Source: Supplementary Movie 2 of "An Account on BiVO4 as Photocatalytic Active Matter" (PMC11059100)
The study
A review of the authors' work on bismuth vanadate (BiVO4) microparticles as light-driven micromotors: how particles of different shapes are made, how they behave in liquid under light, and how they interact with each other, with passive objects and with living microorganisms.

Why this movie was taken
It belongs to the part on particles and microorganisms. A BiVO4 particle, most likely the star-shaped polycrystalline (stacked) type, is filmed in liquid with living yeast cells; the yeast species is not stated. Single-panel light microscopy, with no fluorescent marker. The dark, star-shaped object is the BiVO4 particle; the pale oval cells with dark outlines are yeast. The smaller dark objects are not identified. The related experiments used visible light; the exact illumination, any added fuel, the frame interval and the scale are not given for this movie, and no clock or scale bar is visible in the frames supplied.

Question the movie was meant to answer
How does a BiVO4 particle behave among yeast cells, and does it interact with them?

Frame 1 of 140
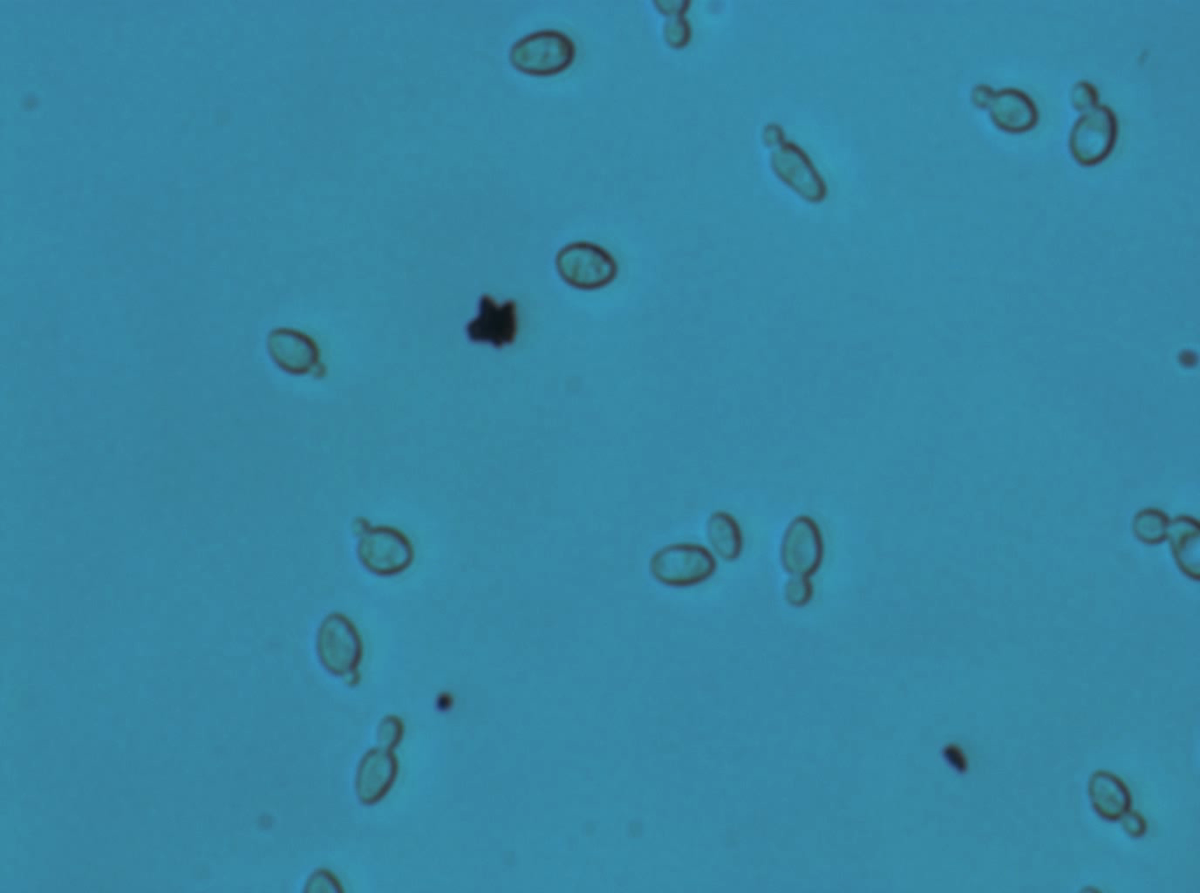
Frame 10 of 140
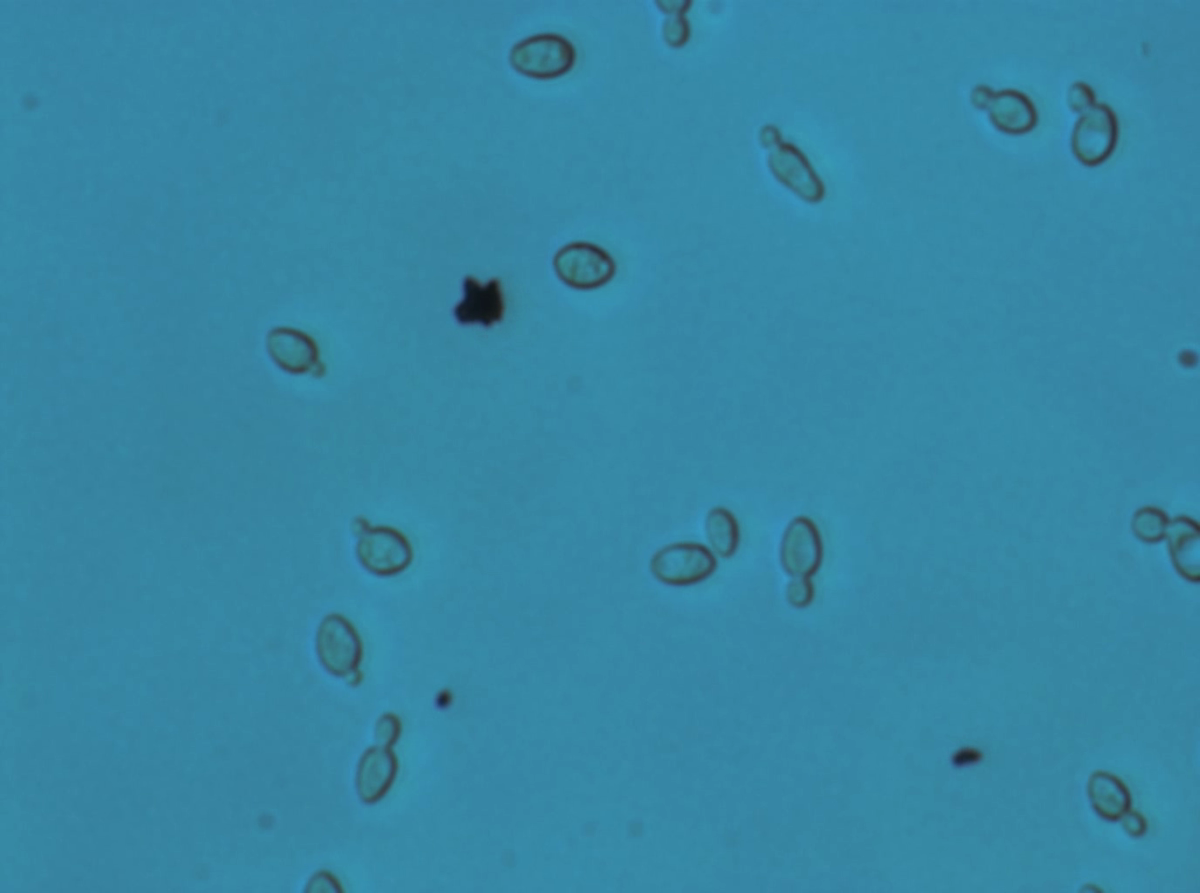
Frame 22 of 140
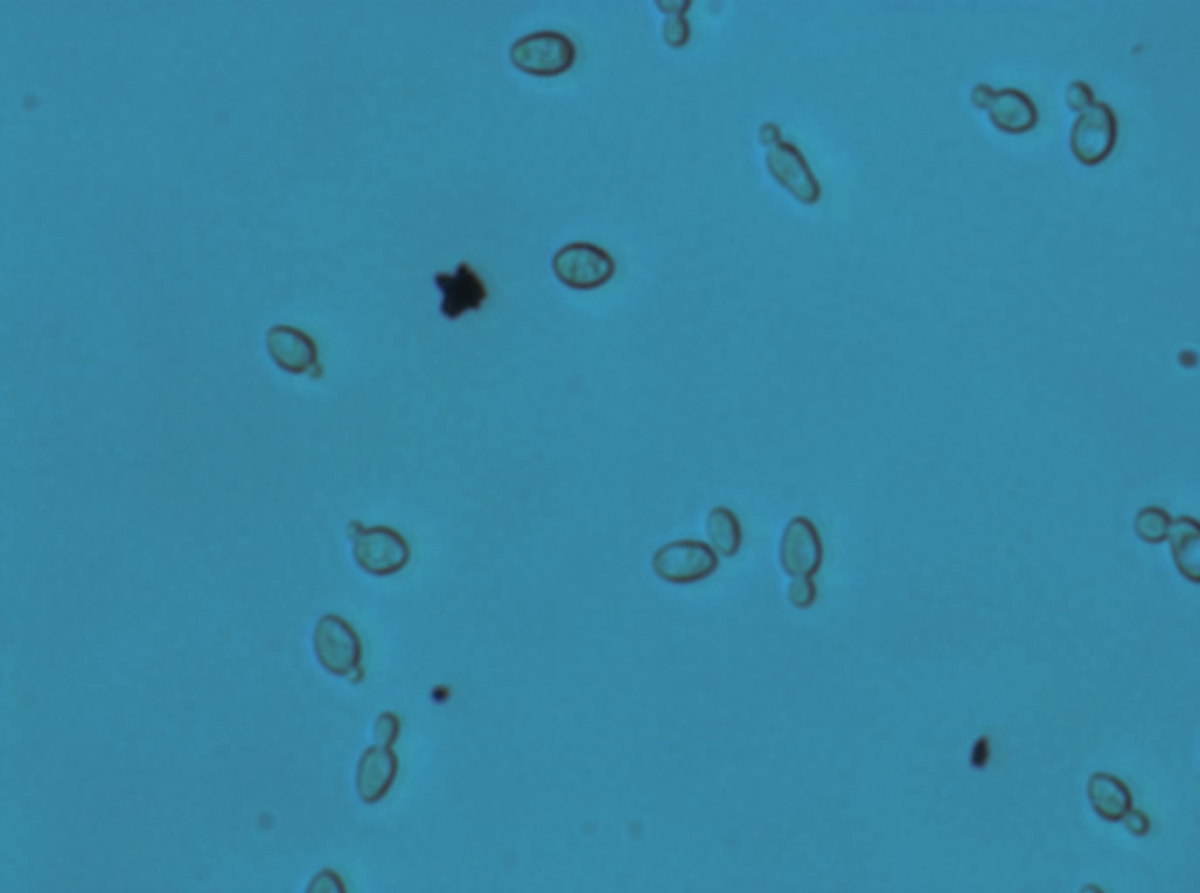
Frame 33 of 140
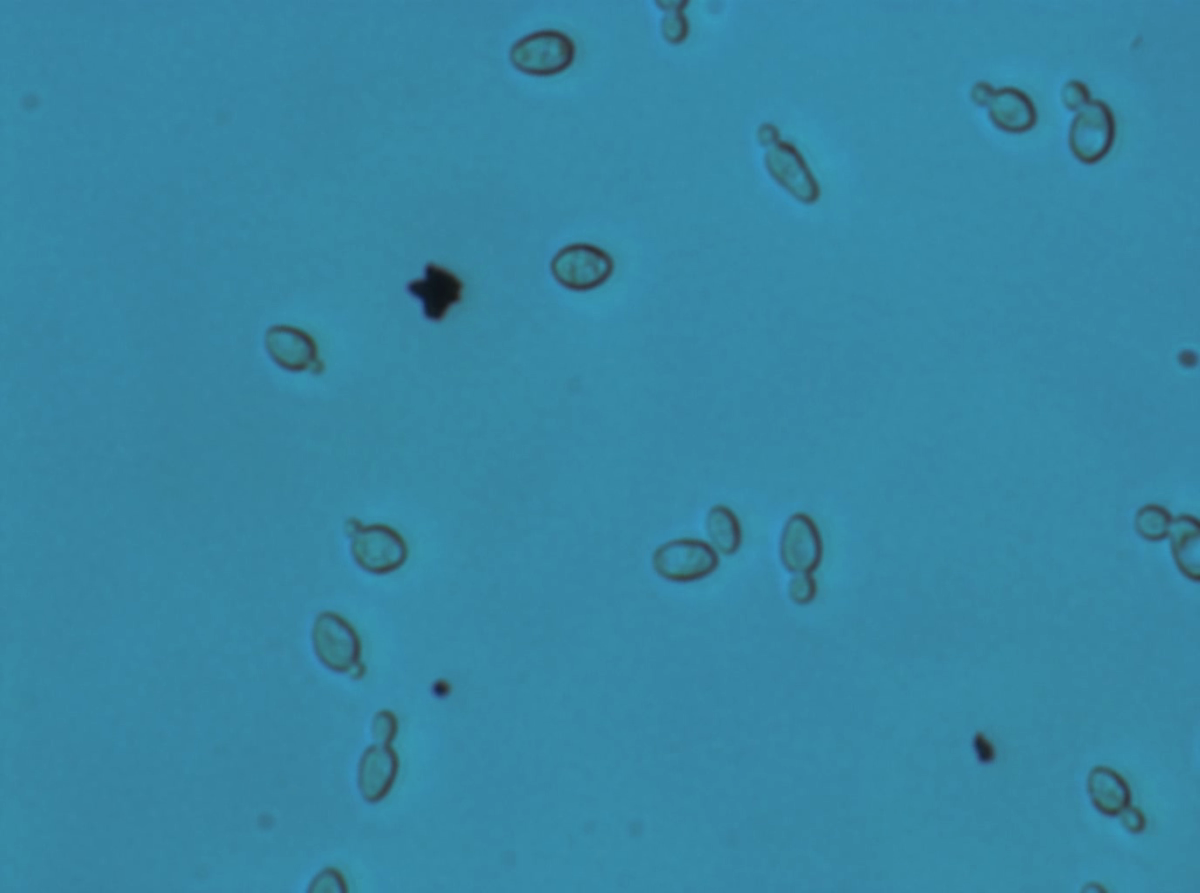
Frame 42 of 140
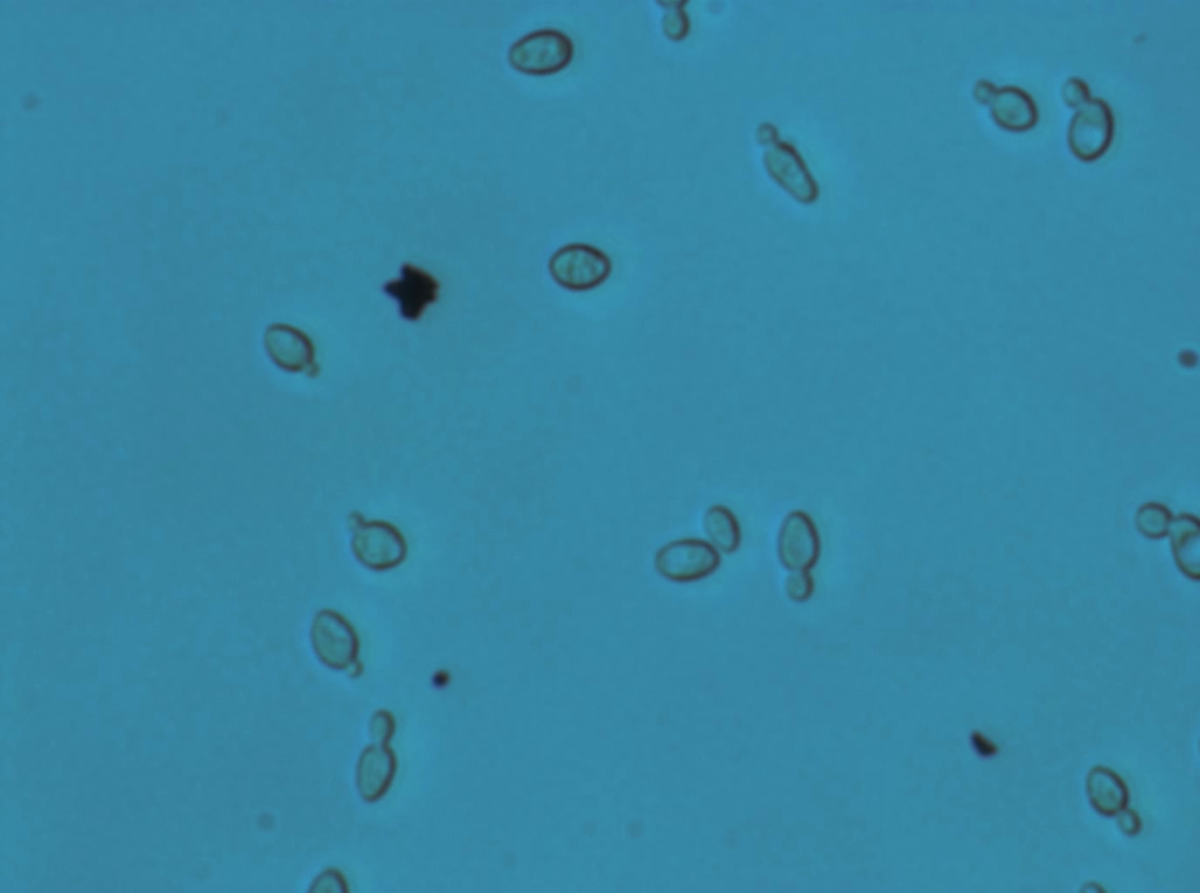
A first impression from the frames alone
The elongated object traces a nearly closed counterclockwise loop, with its long axis turning in the same sense. Seen: it runs rightward (about frames 1-22), shifts slightly upward (22-42), runs back leftward (44-64), then downward (64-77) and rightward again (77-100). This nearly closes a loop roughly half to three quarters of a star width across. Over about frames 1-40 its long axis turns through roughly half a turn, also mostly counterclockwise, with some back-and-forth around frames 33-42. During several runs the axis lies roughly along the direction of travel. The notes describe separate runs, not a loop. Inference: a small chiral circle swimmer, possibly a BiVO4 fragment whose thrust and torque are fixed to its body, would do this. The star's course also bends counterclockwise, but two objects cannot show a common handedness. Thermal motion of a small rod is not excluded, and one loop is weak statistics.

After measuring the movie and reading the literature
Small dark fragment swims and briefly circles
In one movie, one small dark grain far from the star-shaped particle travels more persistently than chance jiggling would allow, makes one counterclockwise turn, then changes outline and leaves on an open path.

Three tests that matter most cannot be run here: switching the light, identifying the grain, and watching more grains. Everything below rests on one grain, one movie and one turn.

The movie was made to show a star-shaped BiVO4 particle meeting a yeast cell. Far away, a small dark grain also travels. I tracked it with a nearby dark dot, the star and the yeast through all 140 frames. The grain is not simply diffusing: its mean-square displacement grows with exponent 1.57, against about 1.2 for the dot and nearly 2 for the star. Over frames 1-100 none of 4000 randomised paths is as persistent, whereas the dot looks random (p = 0.18), although over the full movie the dot is borderline. Yeast do not share the motion, but the nearest is about 170 pixels off, so very local flow is untested. Plain thermal motion is the rival that fails.

The loop needs correcting. The course turns 350 degrees counterclockwise in 80 frames and the path meets itself once, near frame 59, in a flat shape 34 by 13 pixels. It does not close over frames 1-100, but moves off on an open arc.

The axis claim holds only for the first half. In frames 1-57 the axis turns 197 degrees, more than its jitter explains (p = 0.0008). Alignment with the course is loose, up to 64 degrees off. After frame 58 the outline goes from rod to triangle to near-round, most simply a roll or tilt, and the measured axis then stays put while the course keeps turning.

A simulated active particle without a fixed turn rarely turns as much (0.1% with the measured noise); one with the measured turn does so more often (6% upwards). The enclosed area does not tell them apart, and tumbling out of plane was not modelled. So a body-fixed torque is plausible, about even odds, and handedness is not established.

The passages and figures opened in the source paper do not mention this grain; Figure 12a crops it out. Circling is familiar here: the paper plots it for assemblies, Movie 1 shows many circling particles of both hands, and the same group explains curved single-crystal paths by non-axisymmetric shape, with inclined crystals running straighter.

This is a real but ordinary case: one grain, probably BiVO4 debris, that swims, turns once and reorients. Its composition, its response to light and the cause of the turn remain inferred.

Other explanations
1. Passive Brownian rod. For: small, jittery, path not repeated. Against: 0 of 4000 nulls reach its persistence, near-diffusive dot in the same frames. About 0.04.
2. Drift or flow. For: slow common drift; the nearest yeast is about 170 px away, so a local or higher-lying flow (for example from the fragment's surroundings) is untested. Against: that yeast moved about 4 px net over 1-100; correlations with 11 yeast tracks -0.27 to 0.29, dot -0.06, star 0.03. About 0.08.
3. Active swimmer with no fixed turn, re-aimed by noise and tumbling. For: turning stops after frame 57; loose alignment; enclosed area is ordinary for it. Against: thermal-noise version gives the observed turn in 0.1% of runs. A version with out-of-plane tumbling was not modelled. About 0.35; main live rival.
4. Motile organism. Against: opaque like the star, irregular triangular outline. About 0.03.
5. Coding artefact. Keyframe spikes every 12 frames; motion spans many groups and does not depend on threshold. Excluded.

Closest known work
Nearest: PMC9403636 (opened, passages), same group: single BiVO4 crystals swim on curved and circular paths, attributed to non-axisymmetric geometry with intrinsic angular velocity; inclined ones run rather straight. Same: material family (if the grain is BiVO4), turning, dependence on tilt. Differs: whole crystals, H2O2 and 385 nm light, no yeast. Left as new: only that one small unlabelled irregular grain in the yeast movie does something similar.
PMC11059100 (opened, passages; Figs 10, 11a): circular tracks of assemblies; differs in not being one small grain.
PMC8479359 (opened, passages): asymmetric L-shaped swimmers rotate and circle; simulation of designed shapes.
PMC9523709 (not opened; search listing): shape-dependent sliding of magnetic microtriangles, field-driven.

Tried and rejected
Brownian nulls: rejected for the fragment; for the dot not rejected over 1-100, borderline later. Drift: rejected as cause. Threshold effect: none. Loop closure over 1-100: rejected. Signed area: p = 0.002 over 1-100 against random steps, but 0.12 over 1-128 and 0.09 over 1-140, and ordinary for an achiral active particle: no evidence of chirality. Late frames as dark control: inconclusive (persistence 0.12 on 11 steps; percentiles). An earlier statement that the fragment was simply slow from about frame 105 was wrong: it slows near 97-105, speeds up to 1.31 px/frame near 121, then slows. Axis after frame 57 not used as heading, because the outline is nearly isotropic. Tip-leading motion: not claimed, offsets reach 64 deg.

